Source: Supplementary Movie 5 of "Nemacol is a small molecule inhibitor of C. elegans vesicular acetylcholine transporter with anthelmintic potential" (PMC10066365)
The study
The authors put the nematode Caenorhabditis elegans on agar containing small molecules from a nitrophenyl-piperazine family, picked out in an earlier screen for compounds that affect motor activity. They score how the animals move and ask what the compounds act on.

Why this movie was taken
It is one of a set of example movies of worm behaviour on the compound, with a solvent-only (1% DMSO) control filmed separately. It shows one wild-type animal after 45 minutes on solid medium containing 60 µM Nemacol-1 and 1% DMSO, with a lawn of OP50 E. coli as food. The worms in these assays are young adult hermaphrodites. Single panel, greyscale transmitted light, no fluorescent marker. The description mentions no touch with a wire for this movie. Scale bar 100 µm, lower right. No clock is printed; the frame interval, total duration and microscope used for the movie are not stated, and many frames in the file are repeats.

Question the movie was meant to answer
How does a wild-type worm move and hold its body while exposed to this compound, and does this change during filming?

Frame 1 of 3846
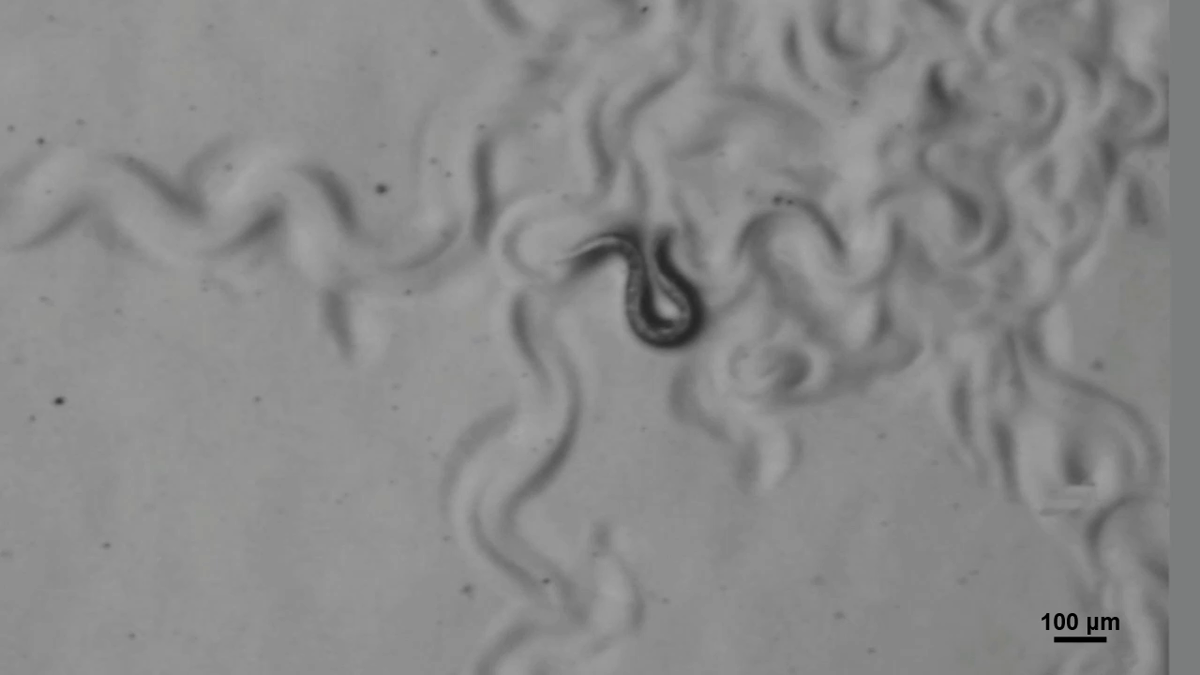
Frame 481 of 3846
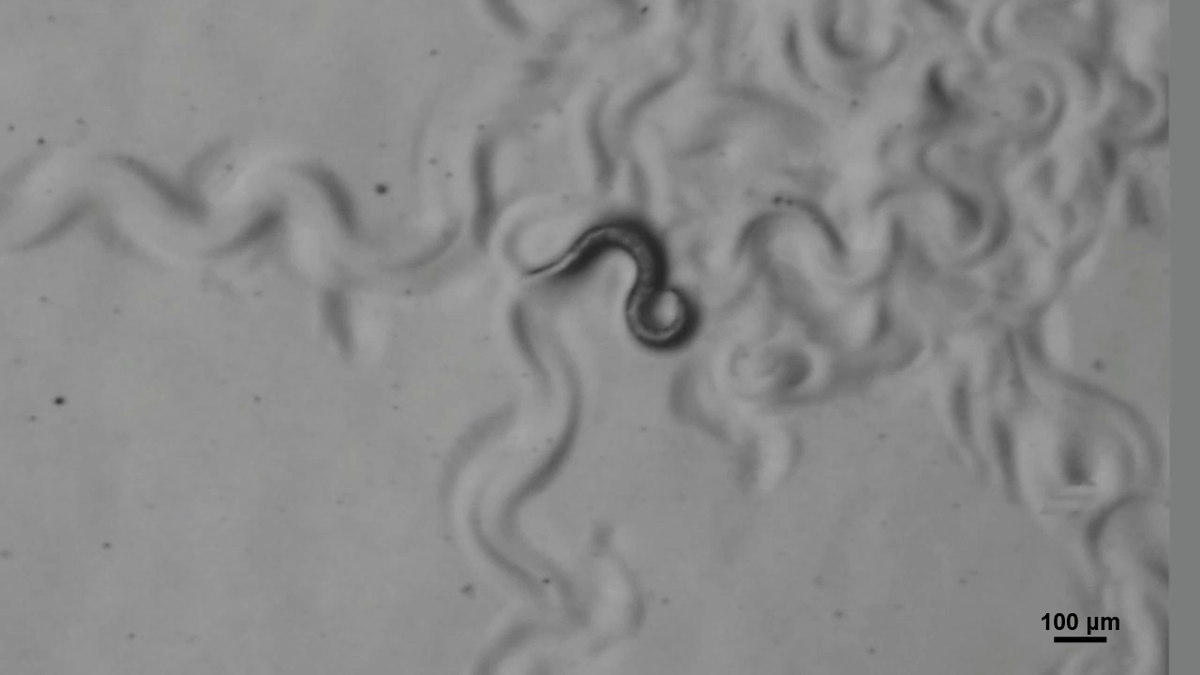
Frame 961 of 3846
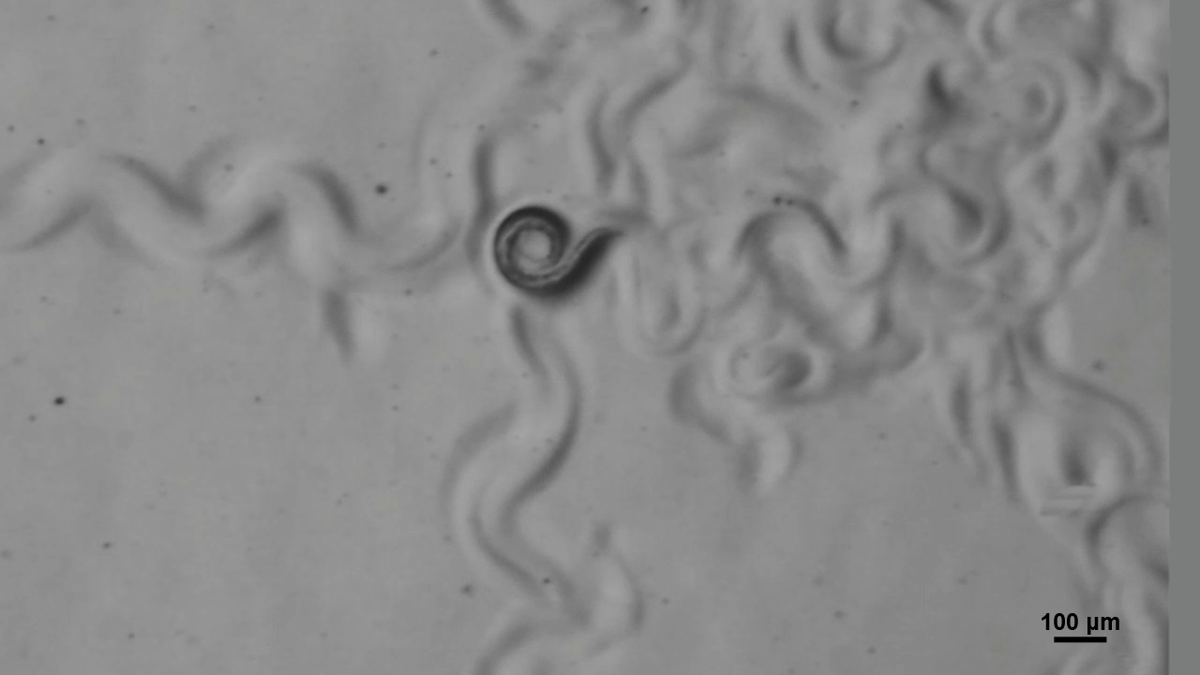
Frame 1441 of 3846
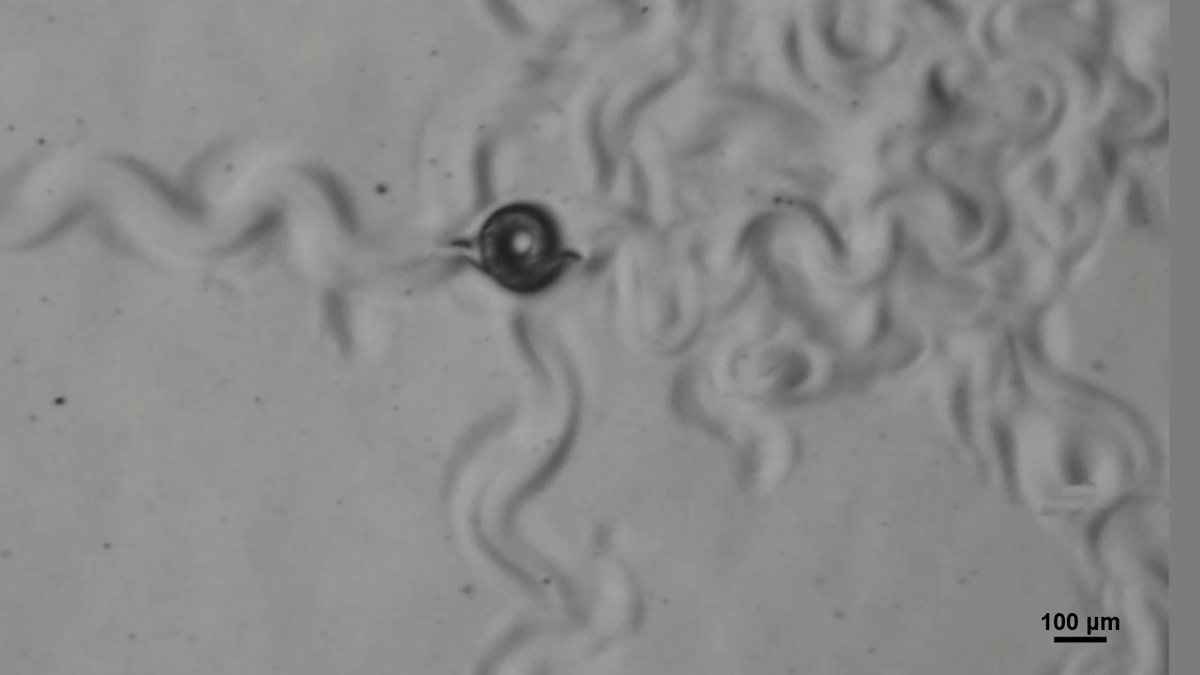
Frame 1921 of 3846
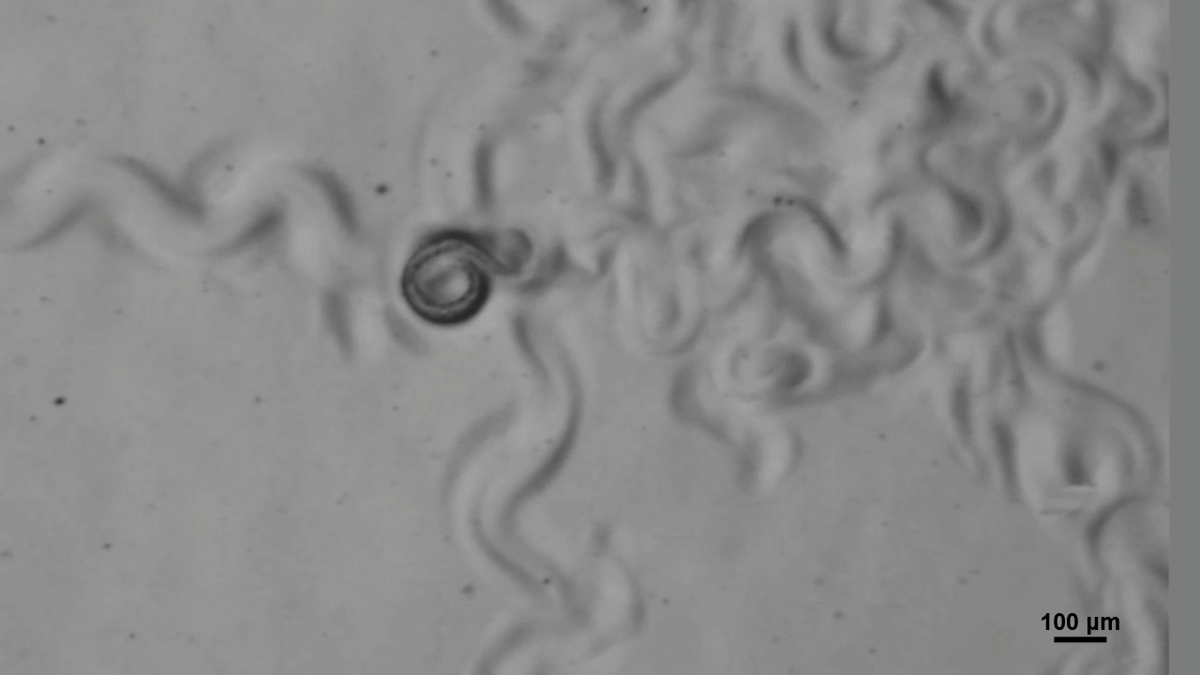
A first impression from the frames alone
The worm's first ring forms on a ring-shaped groove that was already in the agar. Seen: a pale oval loop about the size of a coil lies ahead of the worm from frame 1 and is clear at frames 330-659. By frame 769 the head has curled into a ring that largely overlaps this loop. The notes credit the ring to head motor neurons failing to switch sides and do not mention the older loop. Established: worms on agar can be guided mechanically and by capillary forces along existing grooves. Inference: this coil may have been shaped or started by an old track, or the worm had coiled here before and backed out. In the second case, coiling at repeated sites is partly the agar remembering earlier coils. The later rings at 1921 and 2969 have no equally obvious earlier loop, so a groove cannot be the whole explanation.

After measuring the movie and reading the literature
Worm's first coil partly overlaps an older groove
In one of three coils filmed, a drugged worm's head ran for about a quarter turn along a hook-shaped mark already in the plate and then curled more tightly than the mark; whether the mark steered it is untested, and coils also form without one.

A nematode on soft agar presses a groove, and a sharp bend leaves a hook or ring. Did the first coil of this Nemacol-treated worm form in such an old ring? The decisive test, coiling on fresh against moulded agar, cannot be run here, and the substitute test within the movie is not significant for the frames when the ring forms.

The loop is real and older than the coil. It is there in the first frame, unchanged over 600 frames, with no drift. It is an open hook, not a closed ring. It resembles the U that the worm's own tail-end bend leaves when vacated, and the ring left by a control worm after an omega turn. Who made it was not filmed.

The head overlies the groove only in part. It runs along the left wall within about half a body width for 70-80 degrees, then bends more tightly and cuts inside by 11-23 px. By frame 876 the body is 5-15 px inside throughout. Later the outer turn returns to the groove to about 5 px. Random placements of the loop match as well in 7-10% of trials while the ring forms and 2-3% afterwards; a 10 px displacement makes little difference.

The match occurs in 1 of 3 coils. The other two have no obvious matching loop beneath the head, although they cross other tracks and the worm hides part of the surface before the third. Final sizes are similar. In Movie 4 a worm opens and coils again with no visible ring, though it is described as swimming. In Movie 3 a worm passes beside a ring without entering it, but that worm is not in a coiling phase. None of the four other movies opened repeats the finding.

The drug's cholinergic effect, shown by the paper's dose and mutant data, is thus enough to explain coiling. Three readings of the overlap remain close: guidance of the first quarter turn, a shared cause in which the worm had already curled here and backed out, and coincidence on a crowded lawn. The opposite screen direction of coil 1 hints at guidance, but a body roll could produce it.

The paper does not discuss grooves in what I read, and I found no printed test. What is seen is one partial overlap; cause is untested. It serves as a caution that lawn tracks should be controlled when coil position is scored.

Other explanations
1. Shared cause without guidance: the worm had curled here, backed out and curled again (about 30%). FOR: the hook opens toward the worm, its lower limb leads to the nose region at frame 1, and vacated bends leave such imprints. AGAINST or missing: no reversal was filmed; imprints do not fade, so age and maker are unknown.
2. Coincidence on a heavily tracked lawn (about 25%). FOR: many loops nearby, null of 7-10%, tolerance about 10 px. AGAINST: first contact runs along the wall, not across it.
3. The groove sets coil size or causes coiling (about 4%). AGAINST: coils 2 and 3, movie 4, and the head turning inside the groove. Movie 3 is weak evidence against.
4. Imaging artefact (about 1%). AGAINST: loop static before the head arrives; drift at most 0.4 px.
Maker of the loop is a separate open question: this worm, or another worm's omega turn, since a DMSO worm leaves a ring after one (1 of 1 seen).

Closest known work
Nearest opened: PMC10066365 (text passages, Figs 1-2): same movie and drug; coiling treated as a cholinergic phenotype, no grooves.
PMC5030097 (passages opened): deep coiled omega and delta turns, ventrally biased, in freely crawling worms; no test of old grooves in the passages read.
PMC13518797 (passages opened): touch neurons sense surface mechanics; groove curvature named as affecting friction; uniform gels, no old tracks.
PMC2430527 (opened; no match for groove, track or furrow): gait changes among agar posts; no self-made grooves or coiling.
PMC6010301 and PMC3391229 (search openings only): stretch-sensing in head steering; trails described by curvature.
Worms pressing grooves in agar is established knowledge. Left as new: one instance of a drug-induced coil partly overlying an older loop. No paper found in 10 searches of titles and abstracts measures this; full texts could not be searched.

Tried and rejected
Drift or focus artefact: rejected. Loop as a halo of the worm: rejected, static for 600 frames. Groove sets coil size: not supported. Groove age from fading: uninformative. Random placement test for guidance: did not reach 5% at 743-876. Automated tip track: unreliable after frame 715, because the leftmost pixels are then body, so not used. Lower-limb match: not scored, the worm already lies on it. Imprint calibration: the pale band is not exactly the body centre, so the pale/dark midpoint was used, with a few pixels of uncertainty.

